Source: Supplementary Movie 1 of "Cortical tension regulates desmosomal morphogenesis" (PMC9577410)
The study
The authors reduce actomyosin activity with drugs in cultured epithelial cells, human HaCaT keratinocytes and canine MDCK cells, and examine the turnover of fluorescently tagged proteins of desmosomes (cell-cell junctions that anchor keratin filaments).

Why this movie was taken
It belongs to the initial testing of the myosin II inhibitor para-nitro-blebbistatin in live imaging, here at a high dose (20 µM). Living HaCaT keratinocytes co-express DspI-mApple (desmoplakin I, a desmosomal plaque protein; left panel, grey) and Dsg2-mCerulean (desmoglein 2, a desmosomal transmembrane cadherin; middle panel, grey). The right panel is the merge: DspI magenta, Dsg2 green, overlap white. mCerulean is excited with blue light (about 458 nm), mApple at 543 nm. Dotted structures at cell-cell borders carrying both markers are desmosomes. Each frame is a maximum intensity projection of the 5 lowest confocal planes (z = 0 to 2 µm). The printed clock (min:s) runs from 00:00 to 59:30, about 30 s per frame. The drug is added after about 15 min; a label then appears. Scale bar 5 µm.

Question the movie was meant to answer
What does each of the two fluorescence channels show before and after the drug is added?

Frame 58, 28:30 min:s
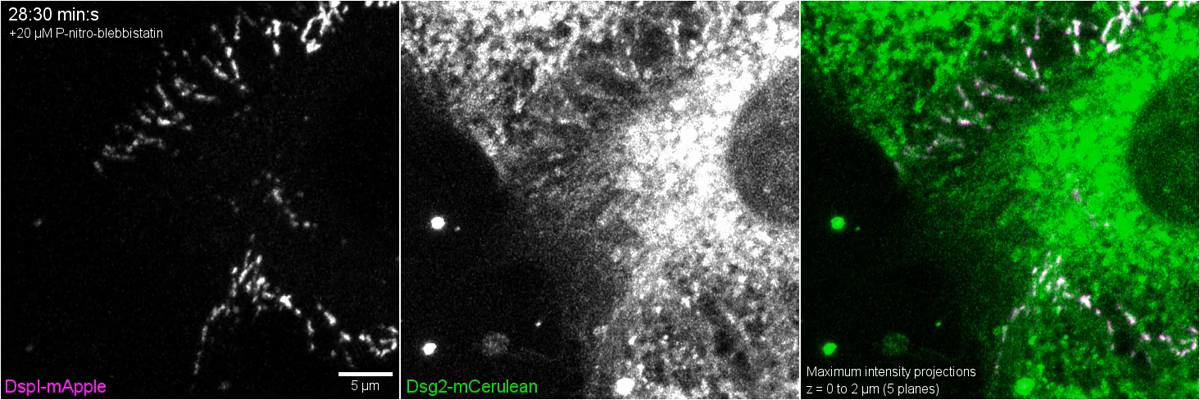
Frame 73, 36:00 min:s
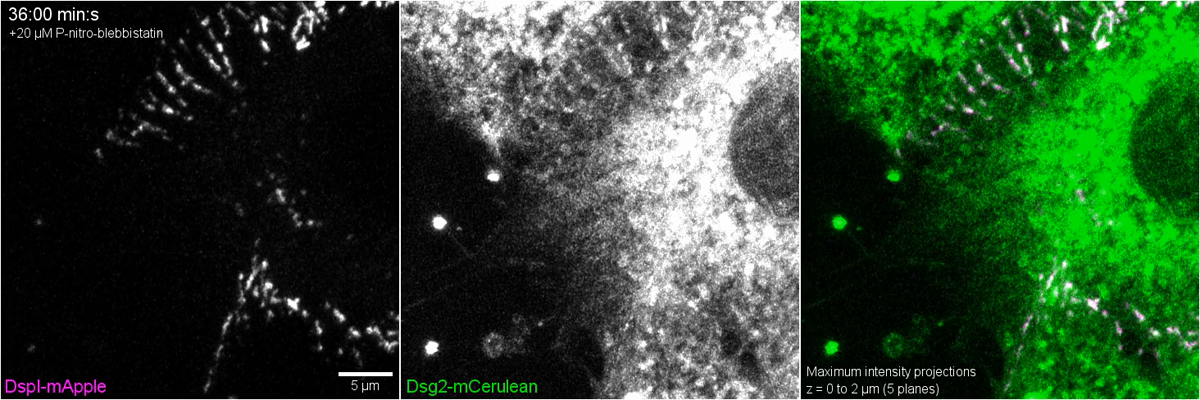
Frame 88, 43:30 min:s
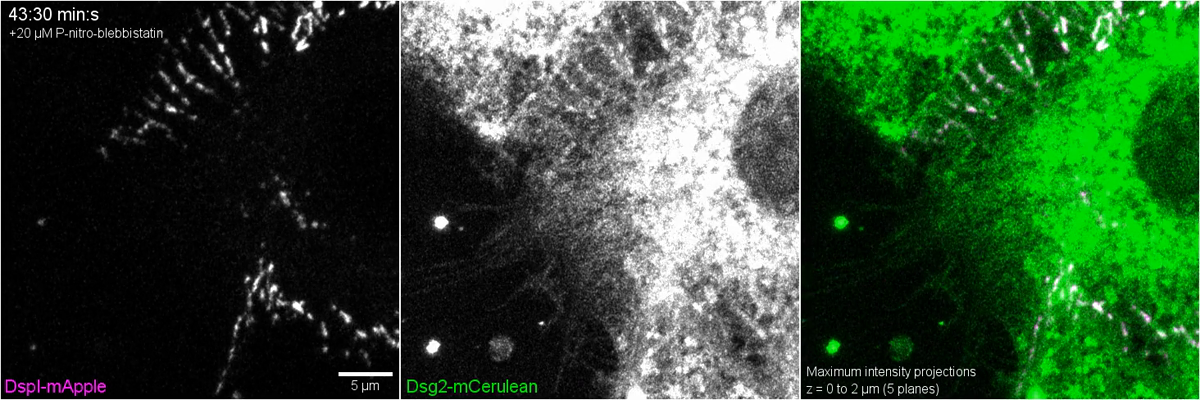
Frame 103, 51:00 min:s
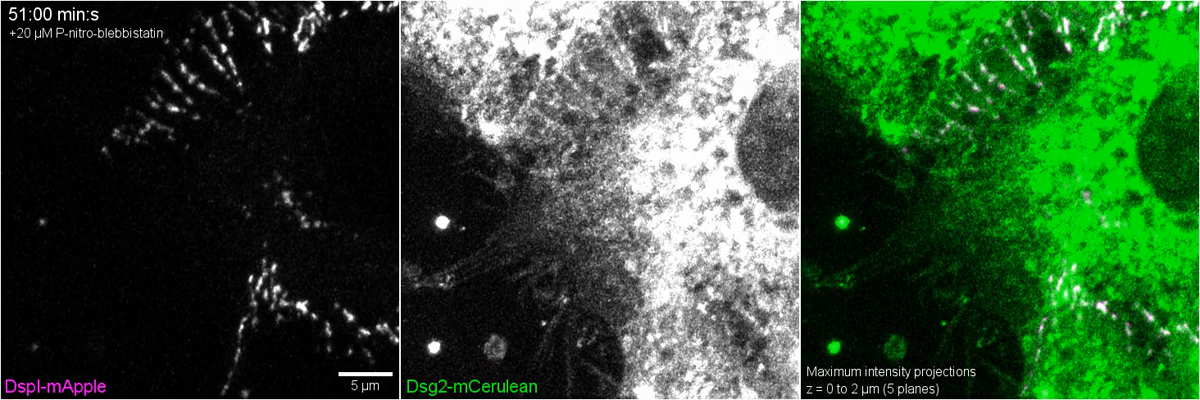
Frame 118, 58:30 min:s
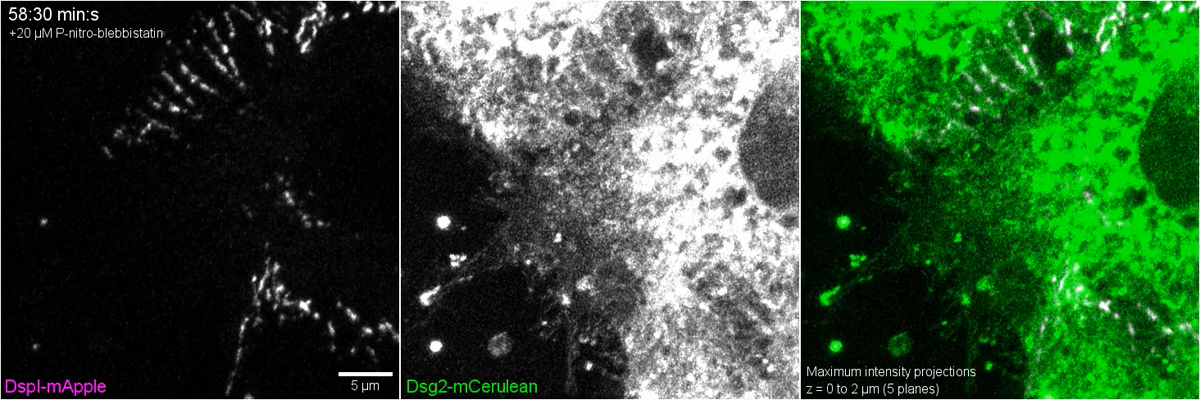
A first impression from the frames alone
Drug-stained membrane stripes run in register with the desmosome ladder. Seen: once the drug loads, the zone around the upper border does not fill evenly. It forms alternating bright stripes and drug-poor bands with the same orientation and roughly the same spacing as the DspI bars, and this sharpens as the ladder orders. Some stripes appear to extend beyond the plaques. Known: the drug is lipophilic, and recent work in epithelial cells describes ER tubules closely associated with keratin and desmosomes. Inference: the drug may be acting as an accidental membrane stain, showing ER tubules or membrane folds anchored at each desmosome row and reorganising with it. The notes treat these stripes mainly as retained Dsg2. Real Dsg2 in the plaques is the main rival explanation.

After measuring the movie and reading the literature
Stripes are mostly desmoglein 2, not drug-stained membrane
In one movie, the bright stripes that line up with the desmosome rows in the blue-excited channel are best explained as tagged desmoglein 2 still visible on top of the fluorescent drug, although a smaller contribution from drug-stained membrane could not be excluded.

The test that would settle this, the drug in cells without Dsg2-mCerulean, is not in the paper's movies, and no ER marker was imaged. What follows is one movie with a few adjoining cells.

After 20 uM para-nitro-blebbistatin enters, the blue-excited channel glows throughout the cells, and bright stripes along the upper border line up with the desmoplakin bars. The register is real: all 33 of 33 late plaques measured at three borders carry extra mCerulean light, and the two channels match at the same 1-pixel panel offset before and after drug. The first reader asked whether the stripes are drug-stained ER or membrane folds. The data favour desmoglein 2 as the main source.

The pattern was there before the drug, and it does not grow with it. In the upper ladder the background rises six-fold, from 20 to 124, while mCerulean excess per unit desmoplakin is 0.55 before drug and 0.59 at the end. At the lower border it is 0.54 and 0.53. Across late upper plaques the excess follows desmoplakin (r 0.60), not local drug level (r -0.24). Bleed-through is too small: 11 central desmoplakin puncta have a median ratio of 0.01.

Not everything agrees. Fitting post-drug frames alone gives a positive drug term at 2 of 3 borders (0.105 and 0.143, intervals above zero), and 11 of 33 plaques gained proportionally more than the background. Masking in a maximum projection followed by recovery could cause this; so could a minority of drug in the stripes, roughly a quarter of the light. These cannot be separated here.

The claim that stripes outrun plaques is not established: contrast beyond nine bars' tips was 10 +/- 7 against 53 inside, and a second test gave changing signs. The drug-poor bands look like the floor between plaques. The sharpening accompanies ordering of the desmoplakin bars themselves.

The source paper already shows desmoglein 2 with desmoplakin in desmosomes and says the drug's autofluorescence prevents reliable evaluation of desmoglein 2. ER tubules at desmosomes are known, HaCaT included (the primary paper was not available), so the idea was reasonable, but this movie does not show it. What is left is technical: residual desmoglein 2 contrast can be measured under the glow where pixels are not saturated. Interest is low.

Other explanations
1. Drug-stained ER tubules or membrane folds anchored at each row. For: ER tubules contact desmosomes, HaCaT included (review PMC11317759); positive post-drug background term at 2 of 3 borders; 5 of 9 bars have some contrast beyond tips. Against: stripes precede the drug and do not scale with it over the whole movie; mean tip extension not significant. As main source 0.03; as a minor contributor about 0.12.
2. Drug binding the plaque itself. Same evidence for and against; not separable from rival 1 by these data. About 0.08 as a minor contributor, 0.02 as main.
3. mApple bleed-through into the mCerulean channel. Tested: 11 central DspI puncta before drug have median mCerulean/DspI 0.01 against 0.56 in the upper ladder, so bleed-through is too small. About 0.01.
Remainder: unresolved mixtures.

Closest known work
Nearest: PMC9577410 (source, opened): same movie; co-distribution and masking reported. Differs only in that residual Dsg2 contrast is measured here.
PMC11317759 (review, opened): ER tubules contact desmosomes and keratin, including in HaCaT, citing Bharathan et al. 2023; ER markers/EM, no drug stain. Bharathan et al. itself (PMC10960982) could not be opened.
PMC4886532 (opened): para-nitroblebbistatin is poorly soluble, aggregates visible with 470 nm epifluorescence; likely explains bright blobs, not stripes.
PMC7010626 (passages opened): Dsg2/Dsc2 clusters with keratin in HaCaT, no drug.
Left as new: only the technical measurement of residual contrast.

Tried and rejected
My earlier lower-border comparison, 46 to 48, used end frames; the fuller range is 24-56 before and 31-52 after, with similar means. The earlier whole-movie regression (0.034, -0.007 to 0.075) ignored serial correlation and mixed the pre/post step; the block-bootstrap, post-only fit is less favourable and is now reported. Stripe extension: inconclusive by two tests. Off-bar orientation: failed its planted control, not counted; off-bar correlation with a row-extension template was -0.022 real, 0.173 and 0.349 planted at 25% and 50% in frames 86-95, but has no computed null. Bleed-through: rejected.

